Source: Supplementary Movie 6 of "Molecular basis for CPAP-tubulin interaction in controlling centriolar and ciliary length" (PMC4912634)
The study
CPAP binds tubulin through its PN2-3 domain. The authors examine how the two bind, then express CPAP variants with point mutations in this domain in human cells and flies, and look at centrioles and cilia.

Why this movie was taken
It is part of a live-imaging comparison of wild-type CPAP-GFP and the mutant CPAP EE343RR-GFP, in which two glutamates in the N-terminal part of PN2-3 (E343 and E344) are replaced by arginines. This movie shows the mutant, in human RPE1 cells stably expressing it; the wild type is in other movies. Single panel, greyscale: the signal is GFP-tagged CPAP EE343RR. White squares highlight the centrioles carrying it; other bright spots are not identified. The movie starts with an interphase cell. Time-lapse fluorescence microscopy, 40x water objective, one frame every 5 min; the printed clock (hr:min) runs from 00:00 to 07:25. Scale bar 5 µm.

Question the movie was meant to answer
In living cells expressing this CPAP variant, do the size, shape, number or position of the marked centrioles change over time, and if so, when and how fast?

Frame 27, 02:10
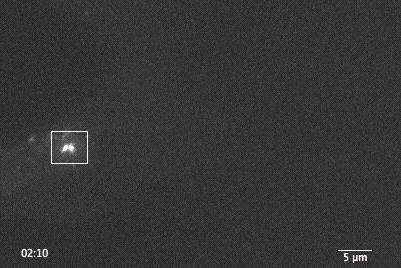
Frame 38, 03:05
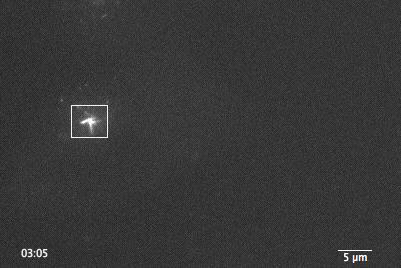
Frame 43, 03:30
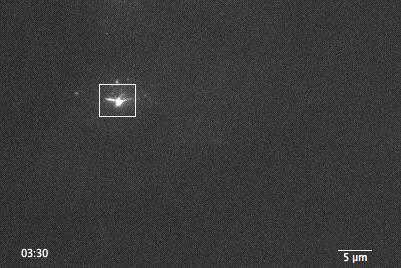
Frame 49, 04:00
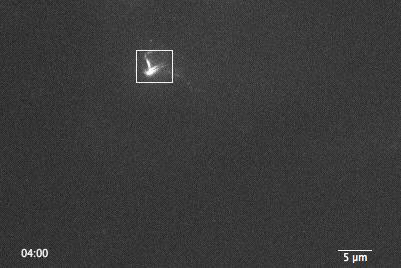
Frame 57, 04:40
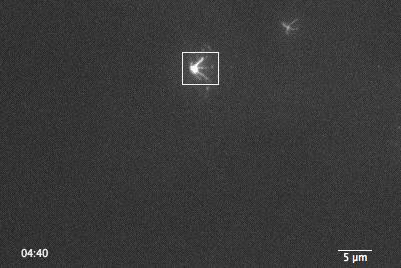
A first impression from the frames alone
Lengthening happens in one episode during interphase, then stops. Seen: CPAP-bearing arms reach about 1.2 µm at 02:10, about 1.8 µm at 03:05 and 2.3-2.6 µm by 03:55. They then hold near 2-3 µm through 05:10 and beyond, with no mitosis. Established: CPAP's PN2-3 domain holds tubulin, and excess CPAP over-elongates centrioles. Inference: if the mutation simply removed restraint, arms should keep growing while tubulin and CPAP last. A late start and a plateau suggest a cell-cycle gate and a remaining brake, such as a distal cap or limited material. Tilt and overlap could hide some length before 02:10, so both onset and rate are uncertain.

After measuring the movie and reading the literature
Mutant centrioles lengthen, then appear to level off
In the one marked human cell of this movie, centrioles carrying a mutant CPAP protein lengthen over about two hours and then look level for about two more, but nothing in the movie tests why, and the paper already plots the delay and the growth.

Untested first: this movie has no depth, cell-cycle marker, cap marker or unsaturated measure of protein, so it cannot say why growth starts or slows. Two counts also speak against a full stop: 2 of 3 arms read longer after separation, and 1 of 2 daughters in Movie 7 keeps growing slowly.

What is seen, in 1 of 1 marked centrosome, is a rise followed by a level stretch. Compact bodies give way to splayed arms by 01:40. Reach from the bright hub rises at about 0.6-0.7 µm/h between 02:10 and 03:55, and a ramp fits better than a straight line. That rate, 0.010-0.012 µm/min, is close to the paper's 0.014. Wild-type centrioles show no comparable rise in 2 of 2 movies.

From 04:00 to 05:45 I followed single arms. Both trackable arms are level or slightly shrinking at three brightness cuts. This went against my first view that the stop was mostly a limit of measurement. The level itself depends on the cut, 2.2 to 3.6 µm. After the centrioles separate, one arm reads 3.3-3.6 µm, as before; two others read 3.9-5.4 µm, with blur, box-line residue or neighbours possibly included. Onset is loose, anywhere from 01:00 to 02:50 by different measures.

Movie 7 does not repeat the delayed start. Both daughters are 2.4-2.8 µm by 00:45, shortly after division. One then stays flat; the other lengthens at about 1 µm/h until 02:30 and about 0.3 µm/h afterwards. Growth soon after division speaks against a gate open only late in interphase, though inherited length complicates this. Slowing in that daughter fits a limit on length, but not a complete stop.

The source already plots the lag and the rise in Fig. 4d, up to 240 min, gives a 3.7 µm maximum, and calls its second example fully elongated at 170 min. What is left is a short level stretch in one cell, after the published curve ends. Brakes on centriole length (CP110, CEP97, CDK1) and a length maximum under CPAP excess are reported elsewhere.

I commit to published over-elongation, with true slowing after about 4 h in this cell at 60% and its cause open. Three-dimensional tracing in several cells, with cell-cycle and cap markers, would decide it.

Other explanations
1) Measurement limit makes the whole plateau (tilt, fading tips, saturated hub): for, level depends on cut and 2 of 3 late arms are longer; against, both tracked arms flat at different angles. 0.35.
2) Slowing from limited CPAP or tubulin: boxed GFP rose about 20% (29,700 to 36,000) then fell slowly, but it is saturated and cannot measure the pool; untested. 0.3.
3) Distal cap brake (CP110/CEP97): Fig. 3a shows CP110 still capping long centrioles; no cap marker in the movie; untested. 0.2.
4) Cell-cycle gate: no marker. 1 of 2 daughters in Movie 7 grows fast soon after division and the other is long but flat; this speaks against a gate that allows growth only late in interphase. Inherited length complicates it. 0.1.
5) Lag from protein induction: the text says inducible CPAP, with 2 h doxycycline before measurements; the movie legend says stable expression, and GFP is bright from frame 1. 0.2 for the lag.
6) Rise is only rotation into plane: against, several arms at different angles and total bright area grow (2.3 to 3.7 µm²). 0.1.
7) Focus or display change: wild-type movies nearly flat, but imaged separately. 0.05.

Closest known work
Nearest: PMC4912634 (source, opened by passages and figures): same cells and effect, lag and rise plotted. Left as new: only the per-arm level stretch from 04:00 to 05:45 in one cell.
PMC5871873 (opened): CPAP overexpression in U2OS gives maximum length at onset, then length falls as centriole number rises; population level, not this mutant.
PMC11756378 (opened): CP110 and CPAP give slow microtubule growth in vitro; CPAP excess gives centrioles over 1 µm in about 10% of cells, in thymidine-blocked cells; no single-cell time course in the passages read.
PMC13322075 (opened): CDK1 and CEP97-CCP110 restrict length; G1 or S arrest alone does not change it; no CPAP mutant.
PMC2993638 (Kohlmaier 2009): could not be opened.
PMC4958302 (abstract only): procentrioles normally elongate in S and G2.

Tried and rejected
Rejected: my first-draft claim that the stop is mostly a measurement limit, after the per-arm test. Longest span at 40 counts: halo and neighbours. Total GFP as a pool measure: saturated. 10-count reach before 02:05: passing bright cell. In-box reach alone: clipped, repeated with the line removed. Automatic values after 06:30: hub splits, replaced by profiles. Movie 7 before 00:40: mitotic haze.
Could not be run: 3D length, cell-cycle stage, cap presence, CPAP or tubulin pool.

